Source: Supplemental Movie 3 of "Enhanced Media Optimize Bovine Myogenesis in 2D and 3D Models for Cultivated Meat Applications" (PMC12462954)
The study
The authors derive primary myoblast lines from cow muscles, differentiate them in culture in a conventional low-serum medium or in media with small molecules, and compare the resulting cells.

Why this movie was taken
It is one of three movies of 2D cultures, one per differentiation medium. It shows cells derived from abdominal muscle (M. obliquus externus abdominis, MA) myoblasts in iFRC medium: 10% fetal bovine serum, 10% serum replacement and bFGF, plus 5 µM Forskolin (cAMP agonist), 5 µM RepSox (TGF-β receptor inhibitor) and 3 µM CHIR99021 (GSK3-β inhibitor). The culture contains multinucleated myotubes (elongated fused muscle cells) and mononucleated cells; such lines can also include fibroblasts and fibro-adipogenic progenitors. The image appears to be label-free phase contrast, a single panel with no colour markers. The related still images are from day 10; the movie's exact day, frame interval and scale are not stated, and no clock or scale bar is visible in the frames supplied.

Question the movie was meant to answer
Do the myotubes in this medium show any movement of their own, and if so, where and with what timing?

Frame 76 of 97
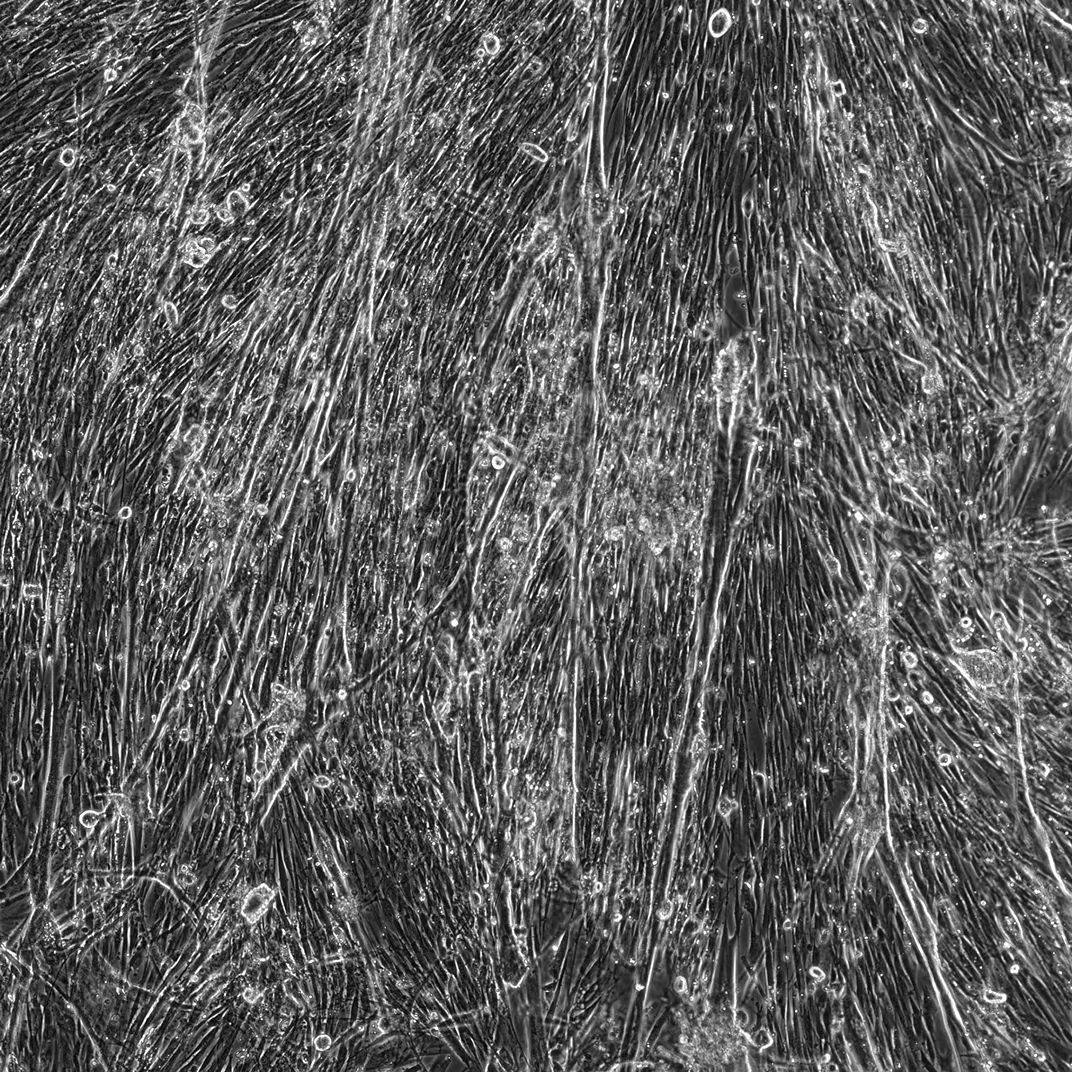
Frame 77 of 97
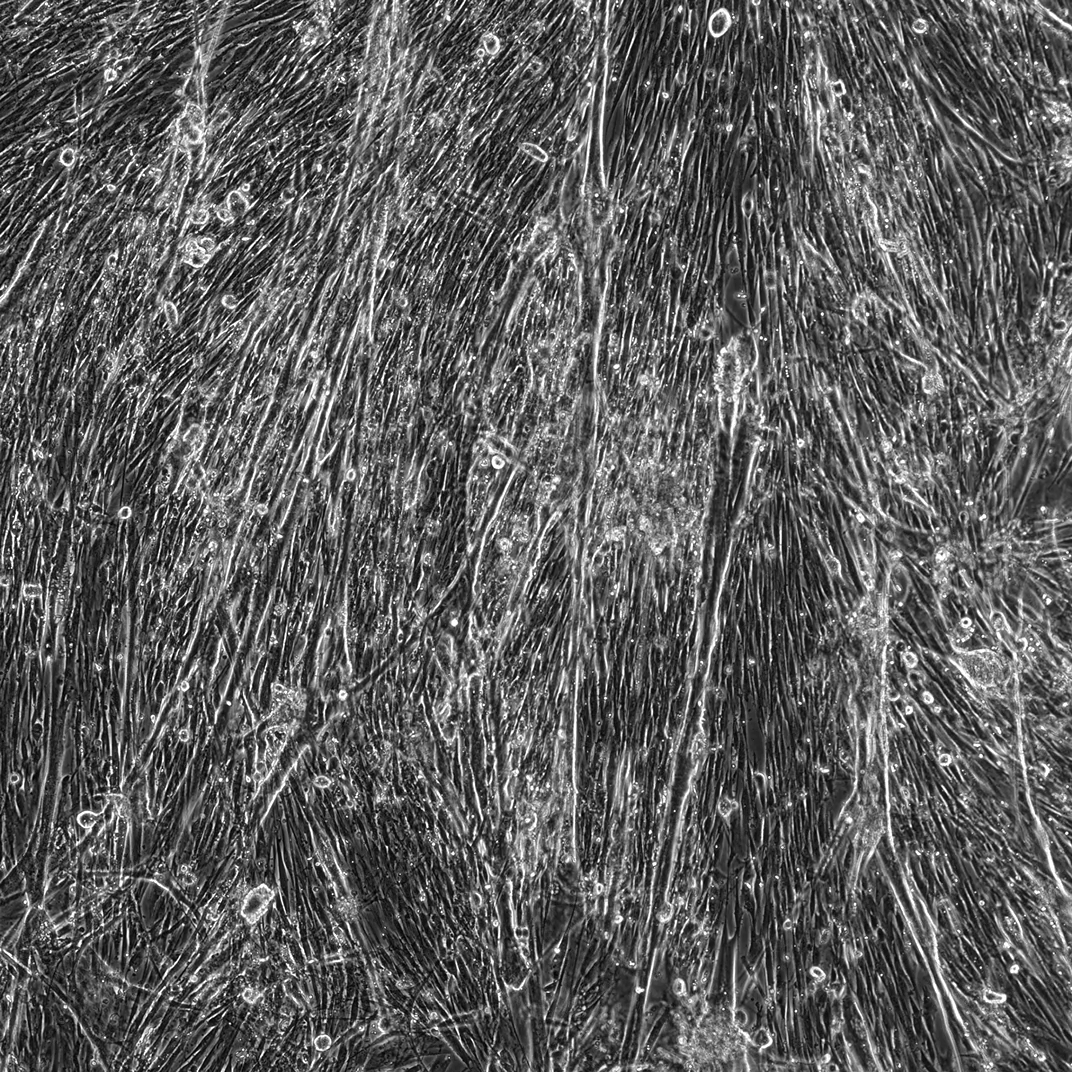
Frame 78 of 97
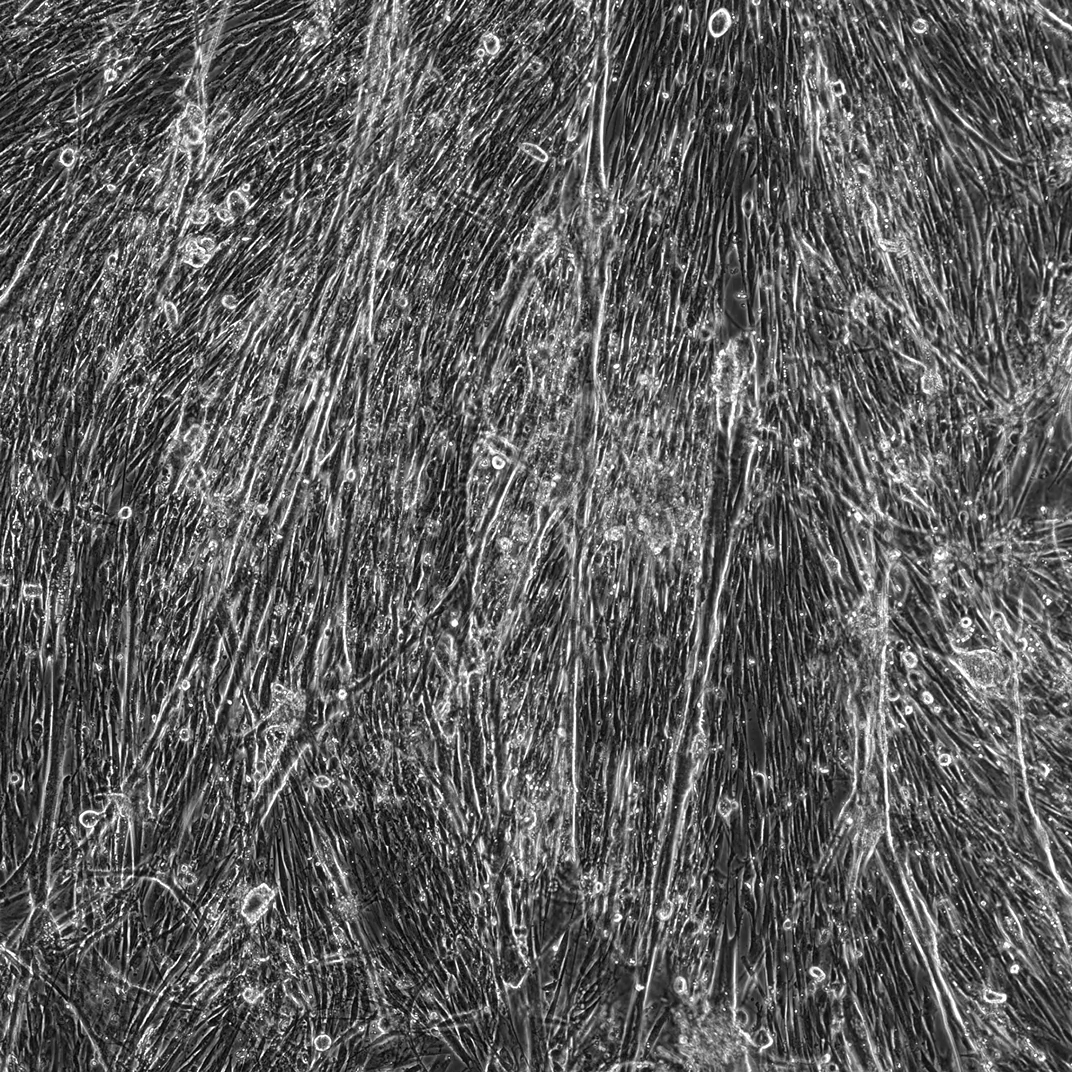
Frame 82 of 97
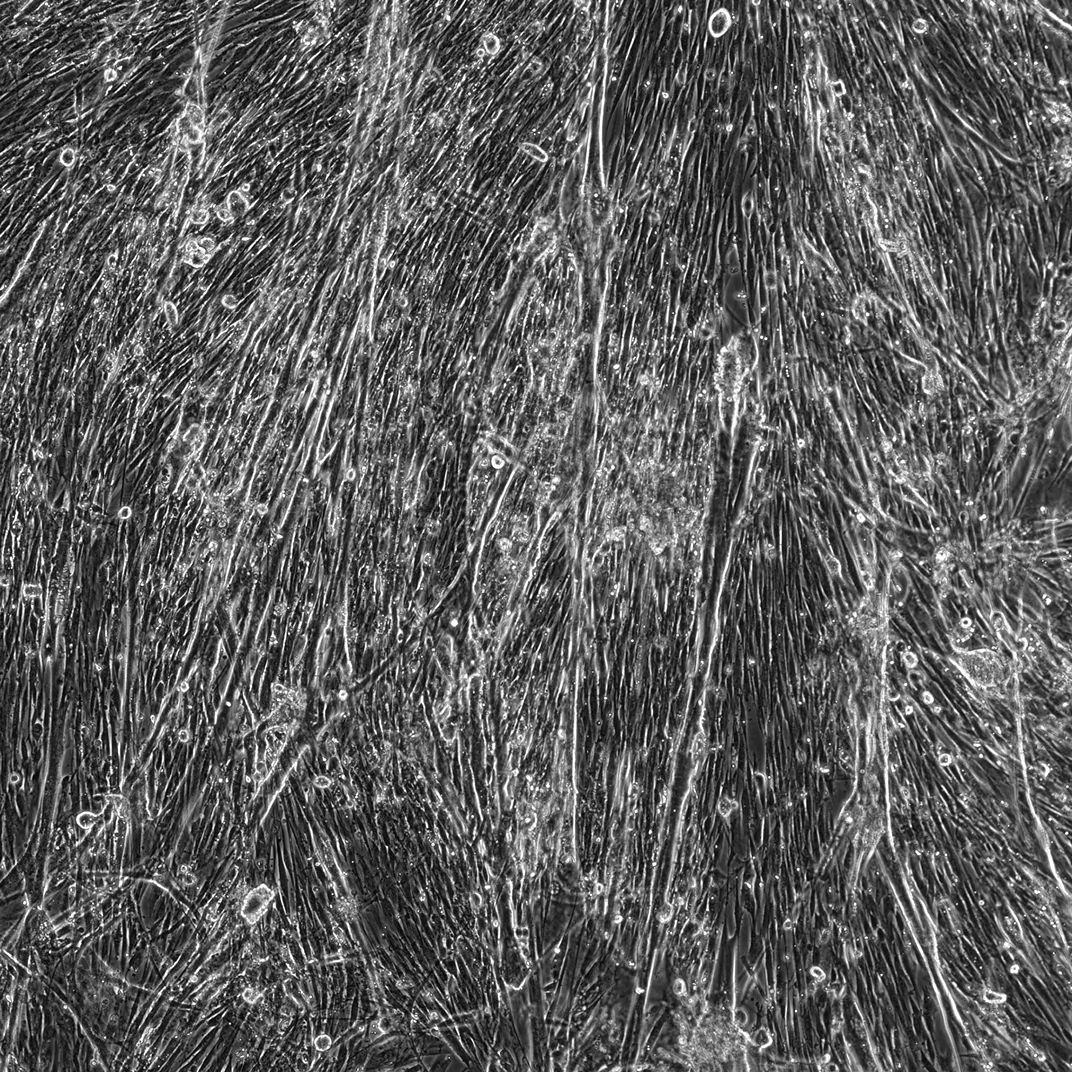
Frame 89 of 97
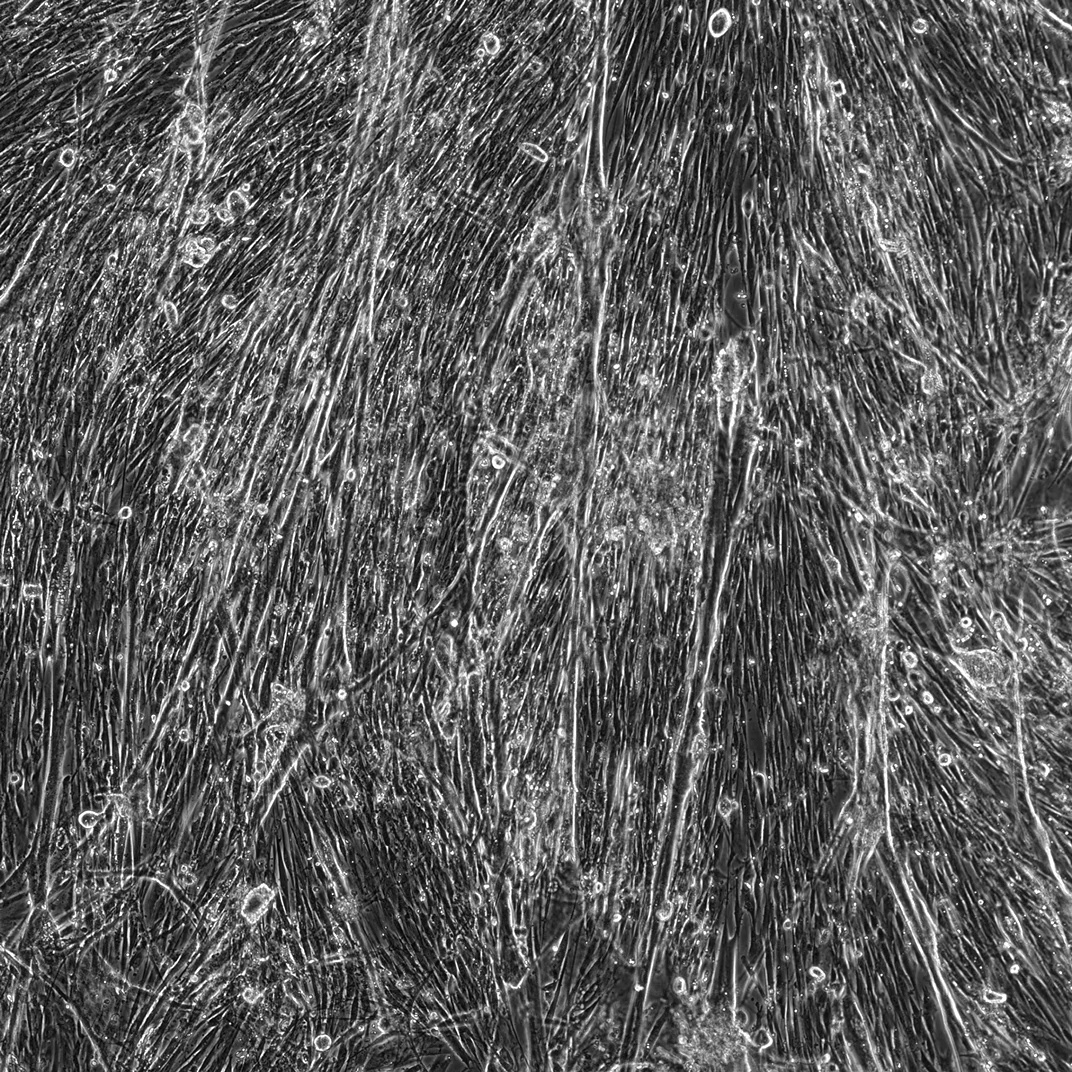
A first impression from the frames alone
Two contractile groups share large contractions but exchange the lead and can part completely. Frames show: the thick myotube and its companions shorten at 72 and 74 without a matching hub movement. The hub's group stays contracted through 78-81 while the thick myotube lengthens. The hub twitches weakly at 83 and 87 while the thick myotube stays long. Both contract at 89, and the thick myotube leads at 91. Established knowledge: mature fibres are electrically independent, but cultured rat myotubes can fire in near-synchronous bursts attributed to electrical coupling or incomplete fusion. Inference: this looks like two weakly coupled oscillators with intermittent conduction and no fixed pacemaker, not one network or a passive tug. Group membership does not simply follow distance, since the hub pairs with cables near the far edge.

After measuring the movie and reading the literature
Two interleaved muscle networks twitch independently
In one dish of cow muscle cells, two intermingled sets of muscle strands each twitch in unison across much of the picture, but the timing of one shows no detectable relation to the other; several apparent shared contractions are one set contracting while the other relaxes.

What cannot be tested here comes first: nothing in this movie shows what joins strands of a group, and twitches last one or two frames, so leads shorter than a frame are invisible.

The sheet contains two dominant contractile units. Two motion patterns hold 59% and 27% of displacement variance, the next 3.5%. T is the thick myotube with left and mid cables; H is the lower-left hub with the right-hand cables and bottom strands. With regions picked by position alone, none of 1755 tile pairs between left-upper and right cables correlates beyond 0.3, while hub cable and right cables, most of the field apart, have median r 0.91 over 195 pairs. Dark zones barely move and drift is at most 0.12 px.

The first reader's hub states are probably inverted. The thick myotube shortens as T rises. The hub cable is longest, and the right cables most bowed, when H is high. With that sign, the fastest steps are contractions in 114 of 138 T tiles and 216 of 244 H tiles. Three other cable measures do not support the sign. So at 78-81 the hub relaxes, and at 89, as at 68, 76 and 78, T contracts while H relaxes. The granular end misleads because it moves with both groups.

The parting is real. T rests through 82-88 while H contracts at 82, 84, 86 and 88; H rests at 48-51 while T twitches at 48 and 50. Overall 5 of 28 H onsets and 2 of 19 T onsets fall in the other's rest.

Lead exchange is not supported: zero-lag, lagged and windowed correlations lie within shuffles, and 4 of 19 T onsets coincide with H onsets, expected 5.6. Against independence, sources built from extreme tiles correlate 0.82 to 0.12 depending on trimming, blind cluster medians 0.62, and 74 of 351 thick mid-right pairs exceed 0.3. I take this as mechanical pull, because it vanishes between distant strands. Coupling near 0.2 could be missed.

Movie 2, the one other contractile 2D movie, shows similarly separate hubs. Movie 1, conventional medium, is nearly still.

The paper reports contraction only; Figures 2, 6, S2 and S7 give no 2D timing. Rat myotubes show concomitant bursts attributed to coupling or incomplete fusion, which could explain synchrony within a group. The best reading is two independent units in one field, a new case of known behaviour.

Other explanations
1. Weakly coupled oscillators exchanging the lead (first reader): about 10%. For: coupling of 0.2 or less, or brief coupling, is not excluded; some source definitions correlate. Against: no lag, window or onset test beats shuffling; distant pairs are at zero.
2. One network with conduction failure into T: about 8%. For: partial fusion and failing spread proposed for rat myotubes. Against: T also twitches while H rests (48, 50), coincidence at chance.
3. One active group dragging the other: about 4%. For: the granular end and mid strands carry both signals. Against: left-upper and right cables move fully and are uncorrelated.
4. Artefact (drift, focus, compression): under 2%. Against: drift at most 0.12 px; dark zones move 0.08-0.09 px beside cables at 0.4-1.0 px; Movie 1 nearly still.
5. Polarity wrong on my side: about 8%, separate from the above. For: three cable measures do not support my sign and 28 of 244 H tiles disagree. It would restore the reader's 78-81 and 89 labels, but not coupling: T onsets meet H relaxations 6 times, expected 5.5.

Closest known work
Nearest: PMC5095645 (opened), rat myotubes on electrode arrays. Same: aneural spontaneous activity; concomitant bursts across electrodes in most cultures, attributed to electrical coupling or incomplete fusion; failing spread discussed. Left as new here: a mechanical map in cow cells of two interleaved units with unrelated timing.
PMC7599749 (opened): human myotubes with rat spinal cord; individual contractions, then synchronous unified ones by day 7. Differs: nerve-driven, aneural cultures did not contract.
PMC4574010 (opened): pig myotubes contract spontaneously, with movies. Differs: no synchrony passage found by keyword.
PMC7925560 (abstract only): bovine 3D tissue contracting under electrical stimulation.
PMC12462954 is the source paper.

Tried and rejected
Full-resolution flow timed out; redone at half resolution. Hub displacement read as contraction: rejected on cable length, bow and step asymmetry, with three cable measures not agreeing. Trace skewness could not set polarity. Choosing sources by extreme mixing angle: unstable, r 0.82 to 0.12 with trimming, because tiles can be pulled either way; replaced by position-only regions. Window correlations 0.22-0.34 at 11-50: within the shuffle null. Ring Movie 6: flow failed. Rates in Hz not given: the 2D frame interval is not stated.

